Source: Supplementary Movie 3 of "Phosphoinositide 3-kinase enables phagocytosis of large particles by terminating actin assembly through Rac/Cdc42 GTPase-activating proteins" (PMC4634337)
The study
The authors film macrophages taking up IgG-coated particles of different sizes and ask how the actin cytoskeleton and the Rho-family GTPases Rac and Cdc42, which drive actin assembly, are controlled during uptake.

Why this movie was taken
To test the role of a Rac1 activator (a GEF) by forcing it to the plasma membrane. Live RAW 264.7 mouse macrophages express Lifeact (left, red; reports F-actin; labelled Lifeact-mCherry in the frames, Lifeact-mRFP in the caption) and the YFP-tagged GEF domain of Tiam1 (right, green; labelled YF-Tiam1), normally cytosolic. Rapamycin is added to link Tiam1 to a membrane-anchored partner that carries no colour. IgG-coated 8.3-µm beads are then added; the blue rings and discs in both panels are most likely these beads, labelled with fluorescent antibody. White arrows mark beads singled out by the authors. Both panels show the same field. Spinning-disk confocal, 37 °C; frame interval and scale not given.

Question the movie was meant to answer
When Tiam1 is recruited to the membrane, how do the cells and their F-actin behave, and what happens to F-actin and Tiam1 where the cells meet large beads?

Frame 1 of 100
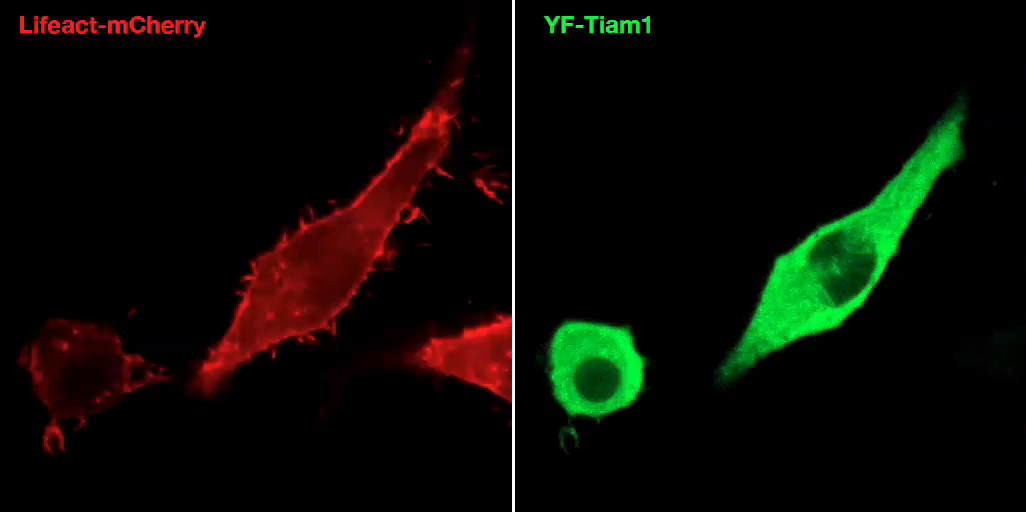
These RAW macrophages are in a resting state, with the Rac activator held in the cytosol, away from the membrane where it could act. Tiam1's GEF domain fills the cytoplasm of the spindle-shaped cell and its rounder neighbour, is largely excluded from their nuclei, and shows no enriched rim at the plasma membrane. Lifeact shows F-actin as a thin cortex with short spikes, small curled ruffles and a few puncta, so the cells have some basal protrusive activity but no broad lamellipodia. The rounder cell also extends a small looped protrusion that contains a little Tiam1, probably just cytosol filling a ruffle or macropinocytic cup. A third cell, at the field edge, has Lifeact but almost no Tiam1, making it a possible internal control.

Normally, IgG on a particle engages Fcγ receptors, whose signalling loads Rac and Cdc42 with GTP locally. Active Rac works through WAVE and Arp2/3 to build the branched actin that pushes membrane around the target. From other work, actin must also be dismantled at the cup base as a large particle is enclosed. Rapamycin will bypass the receptor and put Tiam1 on the membrane, testing whether imposed Rac activation drives protrusion and alters actin at bead contacts. No beads are present yet.

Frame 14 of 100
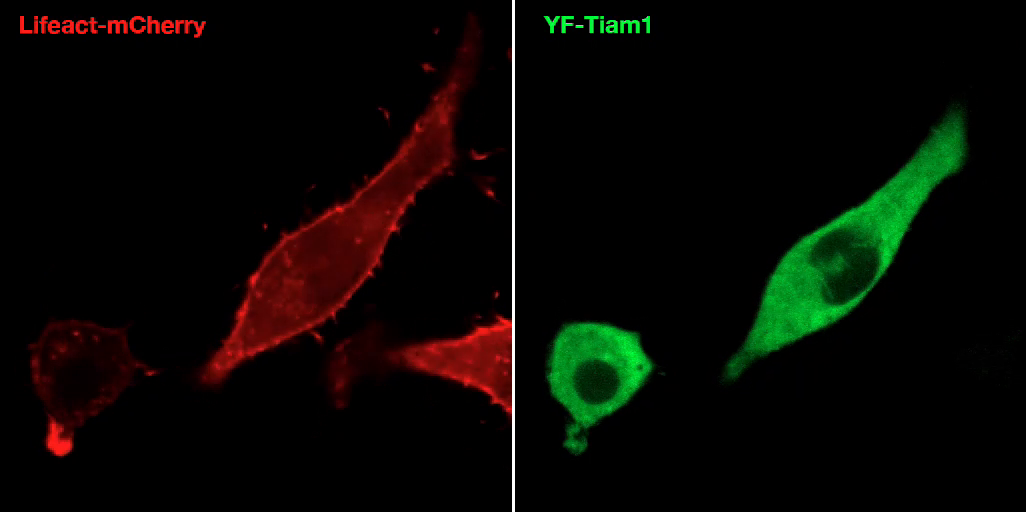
The macrophages are still at baseline: Tiam1 remains diffuse in the cytoplasm with no membrane rim, so nothing yet shows that rapamycin has linked it to the anchor. Its signal fades evenly through both cells without shifting to the edge, which fits photobleaching better than relocation.

Local actin remodelling continues. The rounder cell's small loop fills in to become a compact knob, and Lifeact there brightens steadily while the rest of the cell dims. Tiam1 in the knob stays below the level in the cell body, so the rise is probably real F-actin assembly or compaction, perhaps a ruffle folding or a cup closing, rather than extra cytosol. The spindle cell meanwhile loses many of its spikes, leaving a smoother cortex. The neighbour with almost no Tiam1 extends a faint, actin-edged protrusion toward the other cells, showing that these macrophages can protrude through their own signalling. Imposed Rac activation will have to exceed this background.

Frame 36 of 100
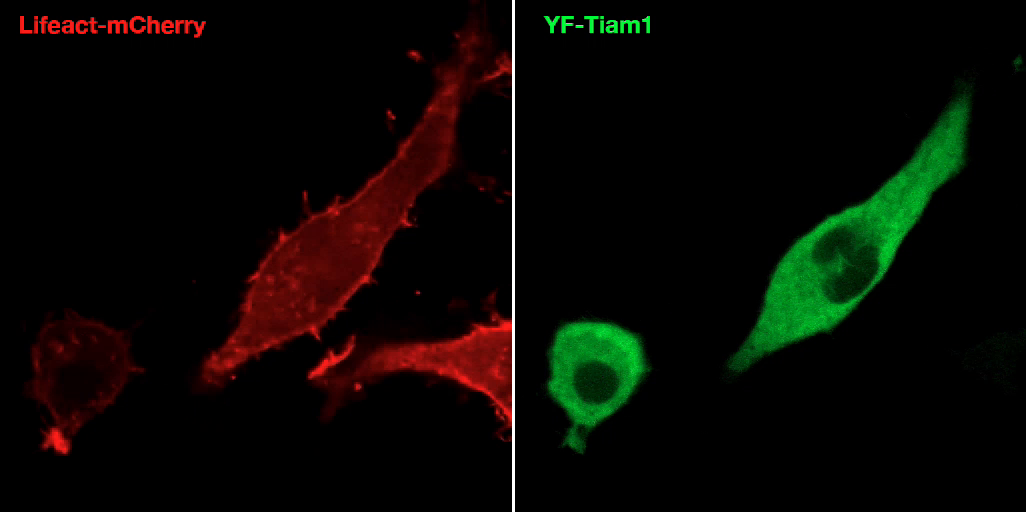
The macrophages reach the end of baseline with the Rac activator still in the cytosol. A title card announcing rapamycin fills frames 22–35 and shows no cells, and the cells after it look one ordinary step on from those before it. Diffuse Tiam1 here therefore means that no visible time has passed for the drug to act, rather than that recruitment is slow. Neither cell spreads.

The clearest actin assembly is in the neighbour with almost no Tiam1, where the faint protrusion gains a sharp, Lifeact-rich edge facing the spindle cell by about frame 18 and holds it through the few remaining recorded frames. It is probably a ruffle or lamellipodium built by Arp2/3 under the cell's own Rac signalling, although part of it may simply have risen into the focal plane.

In the rounder cell, the actin knob shrinks from a smooth, bright mass to a ragged remnant, so the earlier accumulation was transient, as expected for a ruffle or cup whose actin is being dismantled. The spindle cell regrows a few spikes, suggesting that their earlier loss was ordinary turnover. Its interior actin puncta also become more obvious, perhaps endocytic patches or adhesion-associated actin near the ventral surface.

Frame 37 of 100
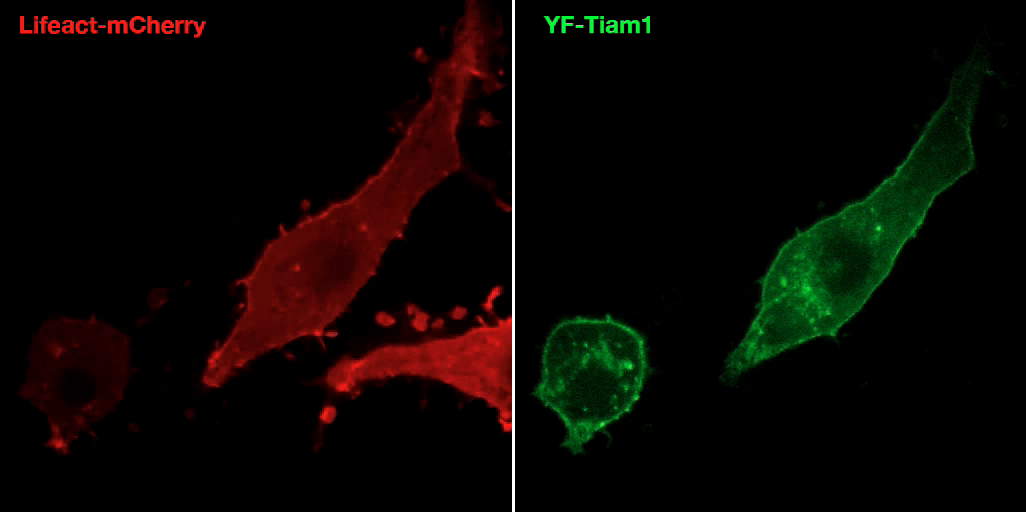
Rapamycin has now coupled Tiam1 to its membrane anchor. In both expressing macrophages, Tiam1 leaves the cytosol, which dims strongly, and forms a thin rim around the whole plasma membrane, including the short spikes and the rounder cell's knob. Some also sits on internal puncta clustered beside the nucleus, probably because the anchor also resides on endosomes or Golgi-related membranes. The switch appears in one frame step, but nuclear profiles and fine edges change too, so the recording was probably paused and refocused; its true speed cannot be read.

F-actin has not yet followed with broad lamellipodia. The spindle cell keeps its shape, with a modest Lifeact cortex and fewer, shorter spikes. The low-Tiam1 neighbour loses its sharp leading edge and is now flanked by rounded, Lifeact-positive profiles, perhaps cross-sections of ruffles at a different focal height. Because this cell has little detectable Tiam1, these cannot be credited to recruitment. Uniform recruitment should load Rac everywhere along the membrane, without a spatial cue.

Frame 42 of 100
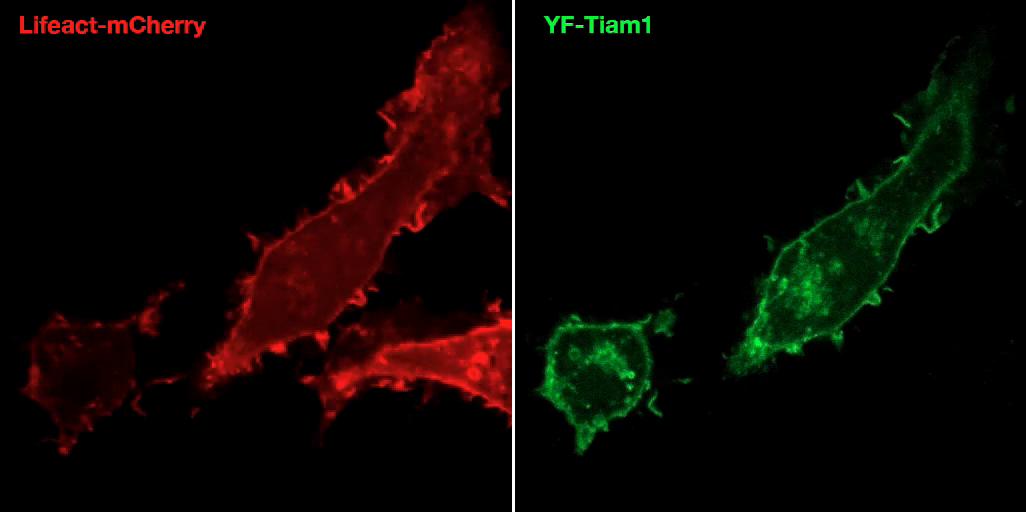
The macrophages now respond to membrane Tiam1 with ruffling all around their edges, probably because Rac activated along the whole membrane drives Arp2/3 branching wherever the activator sits. Whole-cell photoactivation of Rac1 similarly replaces small protrusions with sheet-like ruffles in epithelial cells [PMC8042924]. In the spindle cell, short spikes give way to blades that lengthen, curl and fold on both flanks; Tiam1 lies in these folds, as expected of a membrane-tethered protein, while Lifeact strengthens at the cortex.

The spindle cell's far end also spreads. It fans into a broad, actin-rich lamella whose Lifeact-positive area in view grows by roughly half since the previous note, after barely changing at baseline. Tiam1 is weak there, as a sheet too thin to fill the optical section would look, although another cell beneath cannot be excluded. The rounder cell grows ruffles and a side protrusion but its body spreads little. Inside it, Tiam1 also lines a small ring beside the nucleus, perhaps a macropinosome or swollen endosome; it may predate recruitment. The first step includes some refocusing, but the growth afterwards is progressive.

The low-Tiam1 neighbour also gains a thin fringe and actin-lined rings, perhaps macropinosomes, so it is not a clean control: it may carry undetected Tiam1 or be ruffling on its own.

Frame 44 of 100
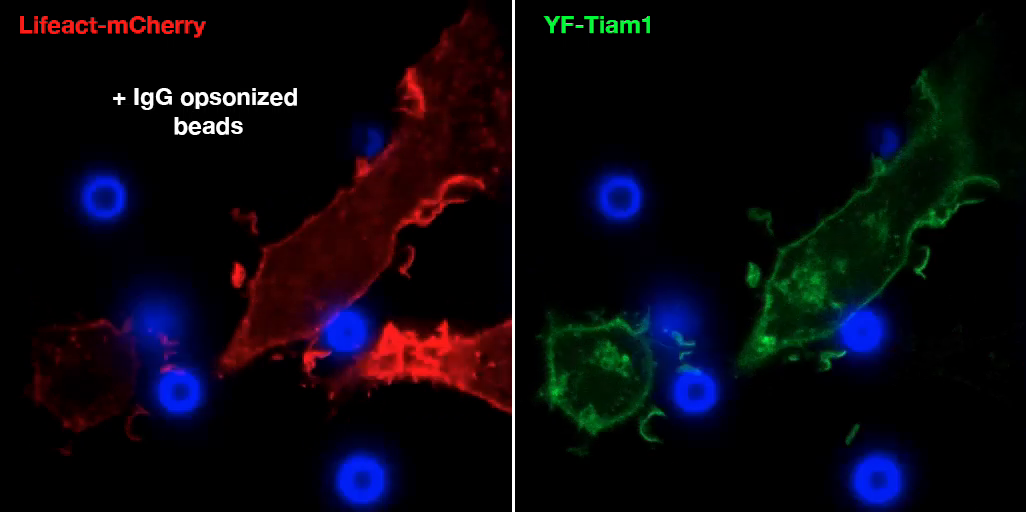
The macrophages meet IgG beads while already ruffling vigorously under membrane Tiam1, so any phagocytic response now starts from a high, unpolarised level of Rac-driven actin assembly. Beads lie beside the spindle cell's flanks and against ruffles near the rounder cell, but neither Lifeact nor Tiam1 traces a cup around any of them. Some beads are probably still settling, and Fcγ receptor engagement cannot be inferred from proximity alone.

Ruffles now appear as curved ribbons seemingly detached from the cell bodies, carrying both F-actin and Tiam1. They are probably sheets that join the cell above or below the optical section. One long blade on the spindle cell's flank curls outward, while another fold compacts, showing continued remodelling. The spindle cell's spiky tip becomes smooth in one step as these ribbons appear, so a focal shift is likelier than spike loss. The low-Tiam1 neighbour also shows bright, angular actin folds, reinforcing that it can ruffle without detectable Tiam1.

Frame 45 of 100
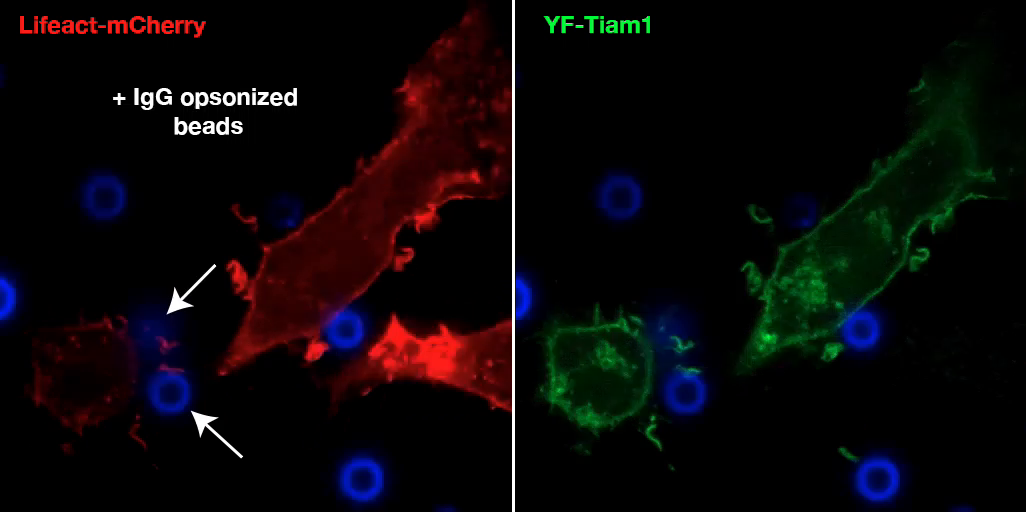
The rounder macrophage may be starting to engage the two marked beads, but it has not yet built a phagocytic cup. The sharper bead moves about a quarter of its diameter toward the cell, while two beads lying away from the cells stay put, so this is not a stage shift. Fcγ receptor binding or a ruffle tugging on the bead could explain the movement, but so could drift, since other beads are still arriving or shifting. A ruffle carrying Lifeact and Tiam1 lies across one side of this bead without wrapping it, and neither marker concentrates around the blurred bead, which probably sits at another height.

Imposed Rac activity continues to drive ruffling away from the beads. The spindle cell's long curled blade shortens and breaks up in the section, while a fold on its opposite flank enlarges and curls. The rounder cell's curved lower ruffle straightens. Protrusion therefore remains spread around the cells rather than focused at IgG contacts.

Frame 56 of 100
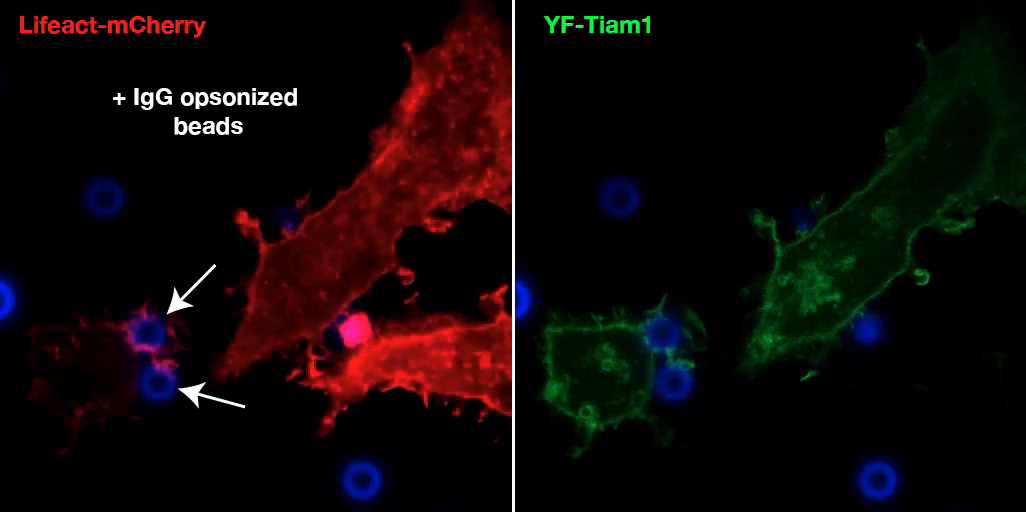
The macrophages now assemble actin at IgG beads, probably as Fcγ receptors add a local cue to the ruffling imposed by membrane Tiam1. On the rounder cell, Lifeact patches spread around much of the upper marked bead as it comes into focus, most strongly on the side facing the cell, as in an early cup with an actin-rich base. Tiam1 lines the same folds at about four-fifths of its level on bead-free plasma membrane, so the activator is present at the forming cup without being concentrated there. The lower bead moves in beside it, with actin mainly on the side where the two beads meet, so neither is clearly enclosed.

The strongest accumulation is on the bead between the spindle cell and the low-Tiam1 neighbour: Lifeact starts as a small patch on the neighbour's side, then fills a shrinking bead profile, probably a cup seen face-on as the bead shifts in height. Free beads stay ringed and lack Lifeact. Tiam1 is not enriched there, so the neighbour probably builds this cup using its own signalling.

Ruffling continues elsewhere: one spindle-cell blade closes into a loop, then collapses into a stalked knob, while the neighbour broadens and ruffles. The spindle cell's far-end lamella finishes widening.

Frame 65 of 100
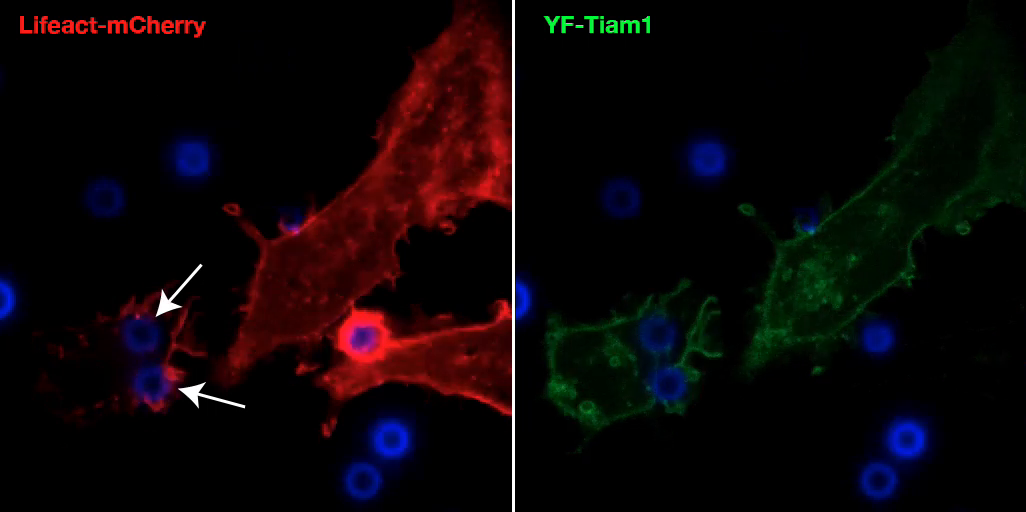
The rounder cell begins taking in the upper marked bead and clears actin from its base. Lifeact on the bead's cell-facing side falls about fivefold from its early-cup peak, while that side loses its bright Tiam1 line and the bead comes to lie within the cell's outline. Tiam1 there falls too, to about 40% of its level on bead-free membrane, so the activator may be partly depleted as actin is dismantled. Both marked beads move inward by about a sixth of a diameter, with Tiam1-bearing ruffles lengthening beyond them. The lower bead lags: a Tiam1-lined membrane still separates it from the cytoplasm, and Lifeact gathers in spikes around its outer side as the cup advances. Closure is not shown for either.

The low-Tiam1 neighbour reorganises the actin at its bead from a filled cap into a ring: a small Lifeact-poor spot opens in the centre and widens while the surrounding collar thickens. This fits a cup clearing actin from its base while assembling it toward the rim, although the bead's profile also enlarges, so focal height could contribute. Tiam1 is barely detectable in this cell, so recruitment cannot be shown to drive it. The neighbour narrows and loses side ruffles, perhaps as actin or membrane is diverted to the cup.

The spindle cell starts a small two-pronged actin cup on its flank bead, while its opposite loop retracts and its knob thins into a looped stalk.

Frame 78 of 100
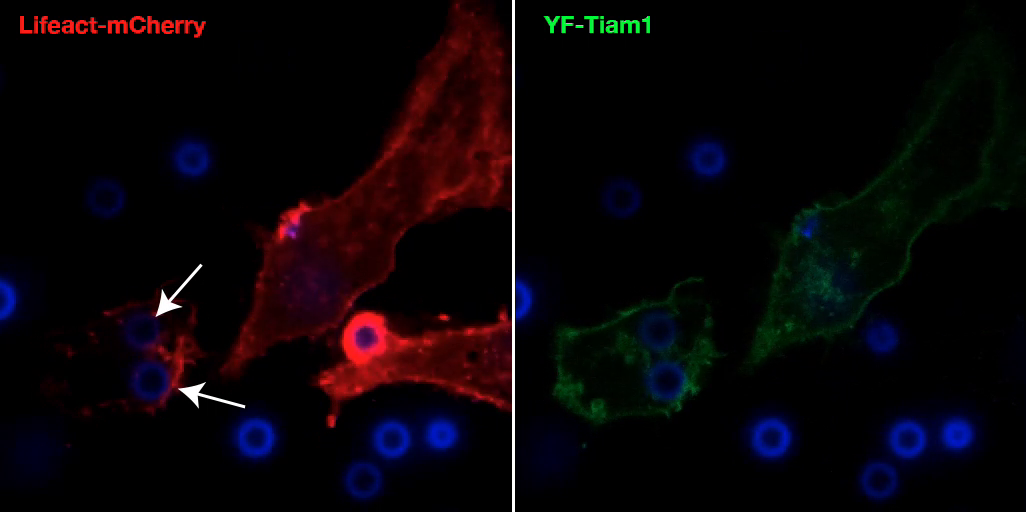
The rounder macrophage now appears to hold both marked beads within its Tiam1-lined outline. The Tiam1 line that still separated the lower bead from the cytoplasm disappears early in this interval, and Lifeact on that bead's cell-facing side falls by about two-thirds, so actin clears from its base as it had at the upper bead. Lifeact persists ahead of it: spikes around the lower bead's outer side give way to a ragged band along the cell's outer edge, while the ruffle beyond loops into a broad fold and collapses toward the cell. This fits cups that dismantle actin from the base outward, with ruffling persisting at the periphery. Some Tiam1 remains around both beads, below its level on bead-free membrane. One optical section cannot show whether the cups have sealed.

The spindle cell strengthens actin at its flank bead: curled folds extend beside it, then compact into a bright cap. Tiam1 in the cap stays at or just below ordinary plasma-membrane level, so extra activator does not explain the extra actin. Meanwhile its looped stalk retracts and its opposite flank smooths, so protrusion becomes more focused at the bead. Late on, another, defocused bead appears over the cell, probably settling on its dorsal side.

The low-Tiam1 neighbour's actin-poor centre widens early, then stabilises inside a thick, persistent collar. Actin clearance has therefore not spread outward through this cup, which perhaps is still closing or has stalled.

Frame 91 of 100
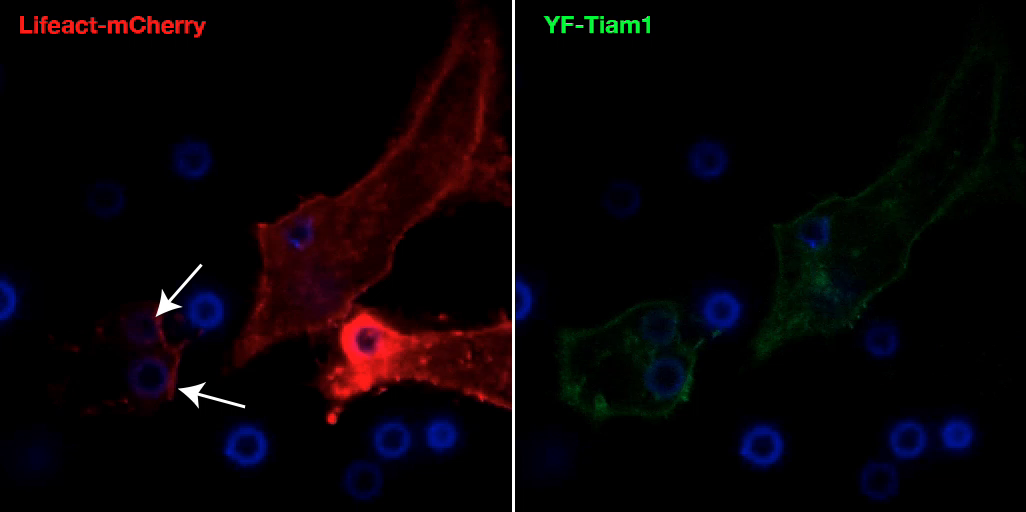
The spindle macrophage now appears to take in its flank bead and clear F-actin from the uptake site. The Lifeact cap first shifts to the bead's outward side, then shrinks to a spot at the cell corner and nearly disappears, losing about two-thirds of its intensity, while the bead moves inward and opens into a ring inside a smooth outline. This sequence fits a cup advancing over the bead and being dismantled behind it, though sealing is unproven and the bead's height also changes. Tiam1 dims overall, perhaps by bleaching, but the membrane at this site keeps about the same share of it as the rest of the cell edge. Its persistence evidently does not force dense actin to remain, perhaps because local GAPs inactivate Rac.

The rounder cell retracts most ruffles beyond its marked beads, leaving a thin Lifeact band at its edge and little around either bead. Faint Tiam1 rims become discernible around most of each bead, stronger than any signal on the free beads, so the membrane that wraps them, or membranes pressed against it, still carries the activator while actin is sparse. A newly arrived bead beside the cell gains no clear cup.

The low-Tiam1 neighbour keeps its intense collar, which becomes lopsided and merges with actin in the adjoining cell body. Its centre partly refills and then reopens, perhaps only as the bead changes height. Completion there remains undemonstrated.

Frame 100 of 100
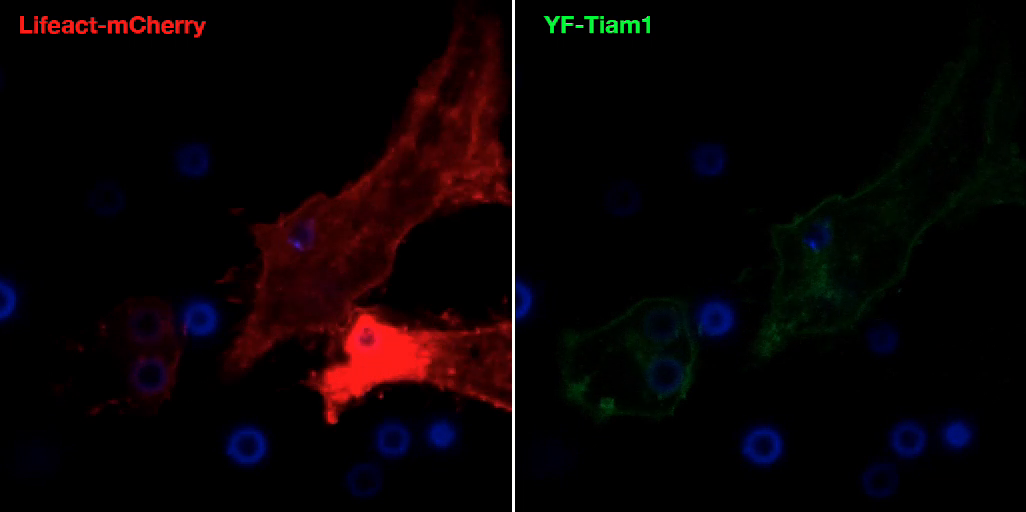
The Tiam1-expressing macrophages stay in a late state with little actin around their beads. The rounder cell keeps both marked beads within its Tiam1-lined edge, and its outer Lifeact band fades. Tiam1 still rings most of each bead, at a level close to that of the cell's own bead-free membrane, while Lifeact there is only a weak halo, a small fraction of the earlier cup signal. Actin has therefore been cleared without losing this activator from the site, probably because Rac GAPs or other disassembly factors outweigh it locally. The halo strengthens slightly, perhaps as focus shifts or a little actin returns. The spindle cell rebuilds no cap on its bead. Rac activity is not reported, one section cannot separate the phagosome membrane from membranes pressed against it, and sealing is still unproven.

The low-Tiam1 neighbour instead gains very strong Lifeact signal, which spreads from the collar through the front of the cell until the collar is no longer distinct, apart from a small dimmer centre, perhaps through contraction or thickening around a stalled cup. Its bead profile shrinks, while the spindle cell gains interior puncta and detached actin flecks beyond its edge, so a focal shift probably contributes.

The unmarked bead shifts about a quarter-diameter toward the rounder cell, but only small flecks touch it, so the cell may be tugging it without forming a cup.

